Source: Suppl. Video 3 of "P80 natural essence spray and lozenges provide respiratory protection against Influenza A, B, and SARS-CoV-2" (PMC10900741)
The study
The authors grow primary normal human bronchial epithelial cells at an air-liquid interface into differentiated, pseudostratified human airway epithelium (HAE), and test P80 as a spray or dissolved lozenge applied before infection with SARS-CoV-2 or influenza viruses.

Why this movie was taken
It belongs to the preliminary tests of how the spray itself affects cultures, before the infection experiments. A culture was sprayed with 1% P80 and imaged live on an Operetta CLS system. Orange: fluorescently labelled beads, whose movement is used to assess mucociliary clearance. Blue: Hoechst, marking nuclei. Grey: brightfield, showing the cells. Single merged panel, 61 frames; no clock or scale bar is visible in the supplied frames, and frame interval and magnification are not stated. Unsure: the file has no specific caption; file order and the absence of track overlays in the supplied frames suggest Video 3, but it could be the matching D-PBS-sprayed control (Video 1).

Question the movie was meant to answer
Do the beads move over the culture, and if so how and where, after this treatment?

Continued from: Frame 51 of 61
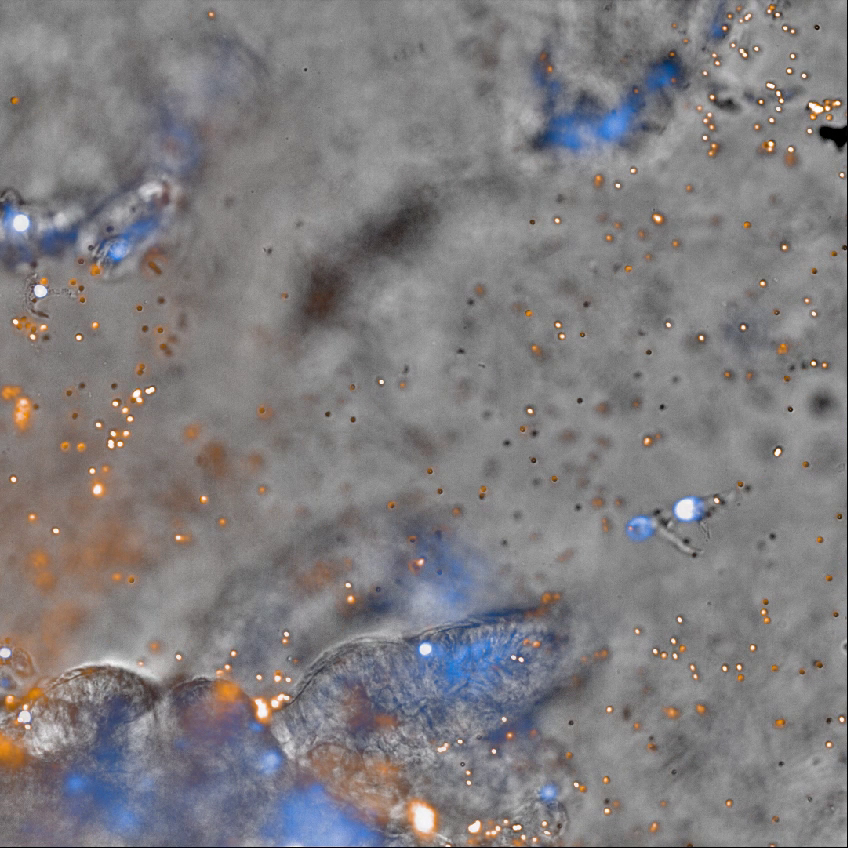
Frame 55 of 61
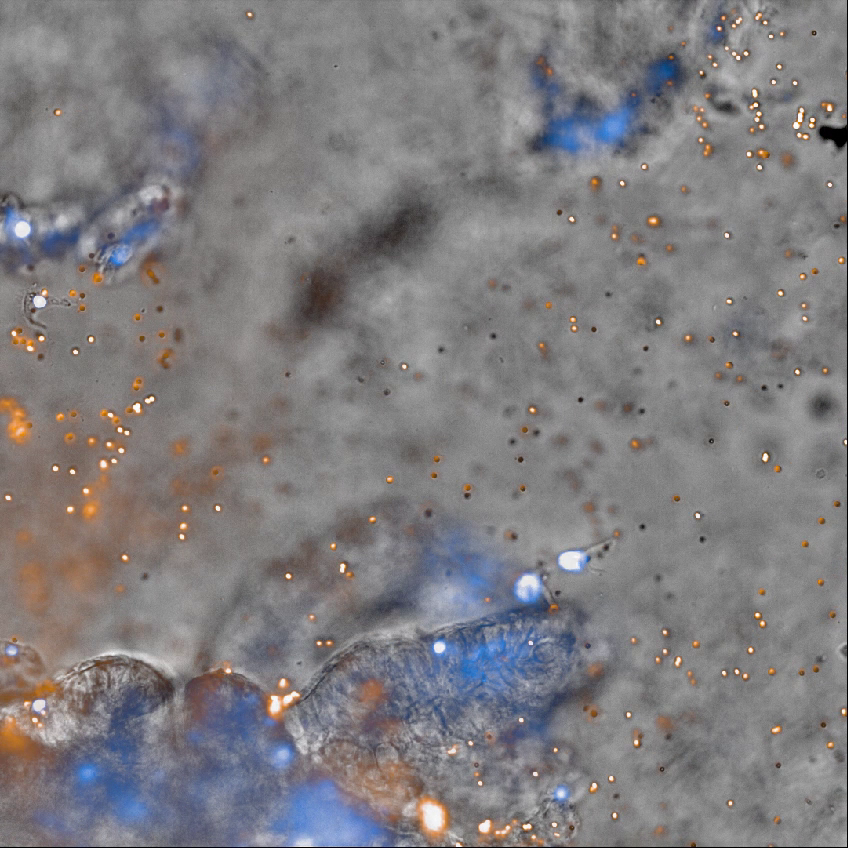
The two tailed cells reach the folded mass without separating, so something acts on them as a pair. They speed up gently as they approach, curve toward the tip and keep almost constant spacing, as two independently swimming cells probably would not. A fast stream shared by both, or a mucus link between them, now fits better than separate self-propulsion. They still far outpace the beads I can follow nearby, including a small group over the mass, so one ciliated cell towing the other remains possible. The leading nucleus sharpens at the tip, showing a change in depth, but contact or attachment is not established. Beads travel on both tails, probably stuck by mucus, so shed cells can carry particles.

Behind the pair, the far-side fluid wakes again. Beads near the far margin, including those beside the nucleated clump that had stayed almost still, begin to drift toward the mass, while beads just beyond its tip have not yet followed. The cells moved first, so this new flow alone does not explain their start.

The mass advances to meet them, faster than before, bringing its nuclei and compact cleft cluster with it. The cell beyond the band drifts with its neighbouring beads, while beads across the upper middle move outward and slow with distance. Transport persists and now delivers shed cells as well as beads to the mass.

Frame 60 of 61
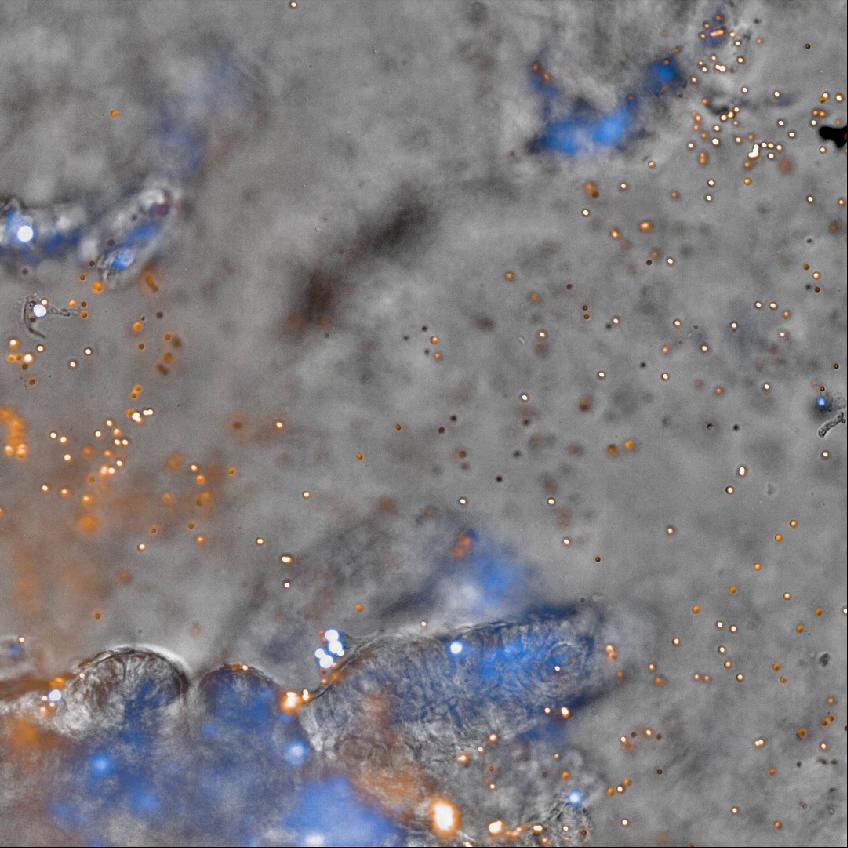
Flow along the folded mass carries the two shed cells from tip toward base while the mass still advances the other way. They do not settle at the tip. They slide along the edge and slow progressively. The leader almost stops just short of the bead-filled cleft in the last step, while the follower is still closing up behind it, so the link between them, if any, is flexible. Slowing where streams converge favours carriage by an edge current, perhaps with mucus drag, over steady swimming, although ciliary beating remains possible. The sequence ends too soon to show whether they have stuck.

As the cells turn and bunch, Hoechst resolves into several compact lobes, so the "pair" may hold extra nuclei or fragmented, dying ones.

On the far side, a second surge toward the mass is under way. Beads there, including those near the far margin that were almost still for most of the movie, speed up until about frames 56–58 and then begin to slow, and another loose cell enters at the margin with this flow. The mass's faster advance continues, so tissue and fluid are both more active than in the middle of the movie, though one need not drive the other.

Elsewhere a doublet near the base moves outward, and beads in the upper middle still drift away from the band. Bead transport therefore persists to the end as local recirculation, trapping and release, with bursts. Neither the flow pattern nor the shedding can be assigned to P80 from this field alone.

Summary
Differentiated airway epithelium clears particles when multiciliated cells beat together and push mucus over a thin periciliary liquid. Here force reaches the surface fluid throughout, but unevenly in space and time; cilia are the likely source, though none is resolved. Times are frame numbers, because the interval is unknown.

A mass of folded columnar epithelium and the raft beside it turn slowly as one body, advancing tip-first from 1 to 60 (slowest about 20–45, faster after 48). Beads along the mass edge run the other way and feed a swirl: outward across the open middle, turning back in mid-field, then returning to the mass. No bead was followed through a full circuit. Beads collect in the cleft at its base.

The far side, around two shed, tailed cells, moves in bursts. It is nearly still until 18, surges toward the mass (peak 30–32), stops by 34 and stays almost still until about 50. The tailed cells start turning at 43–47, accelerate to the mass (49–55) before the fluid around them follows, and slide along its edge; the leader almost stops by 60. A second surge runs from about 52 to 60. Between 42 and 47 another cell separates from the clump beyond the aggregated band.

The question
The movie answers this partly. Beads clearly move to the end, in several directions: outward across the upper middle, back toward the mass lower down, and along its edge from tip to base (6–18, 24–29, 42, 60). A nucleated clump on the far margin stays almost still while the mass and band move, so stage drift cannot explain this. Transport is regional, recirculating and, on the far side, intermittent. Some beads are collected in the cleft (36–47) and others released (18, 42, 60).

The paper's other culture, by file order probably the D-PBS control, looks different. Most of its beads sit still on fixed, crowded cells, and those in one open area drift steadily in one direction; if the settings match, its median bead speed is about a tenth of that here. Motion is therefore not lost in this culture, but with one field each, and loose tissue and open fluid in only one of them, the difference cannot be credited to P80. The movie cannot show whether clearance is normal, the absolute speed, or whether cilia alone drive it. Treatment identity is inferred from file order.

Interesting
1. The epithelial mass advances while beads along its edge run the opposite way (1–60). Cilia on its surface could propel it, as in motile spheroids grown from human airway cells (PMC10811512). Its outer margin also flickers more than the tissue beneath once motion is removed, though sliding beads and edge contrast contribute. Opposed motion: confident; ciliary cause: moderate. High-speed imaging of live-labelled cilia, with and without a dynein inhibitor, would test this.

2. Far-side flow surges and then stops within two or three frames while the nearby swirl continues (18–34), and surges again (52–60). A mucus sheet that yields and then snags on the mass tip is one guess; intermittent outside currents are another. Bursts: confident; cause: low. Mucin staining, a longer recording and cell-free fluid with beads would separate these.

3. The two tailed cells leave almost stalled fluid together, travel along the edge and slow (47–60), carrying beads. Swimming, towing or a faster stream at another depth are all possible. Joint travel: confident; mechanism: low. Live ciliary labels and bead velocities at several depths could separate these. Several Hoechst lobes at 60 warrant a caspase or viability stain, with sprayed and unsprayed controls for shedding.

4. Beads concentrate in the cleft where streams converge (29–47), suggesting that folded surfaces trap particles, probably with mucus. Accumulation: fairly confident; mucus binding: a guess. Mucus-inert PEG-coated beads and gentle mucolysis would test it.

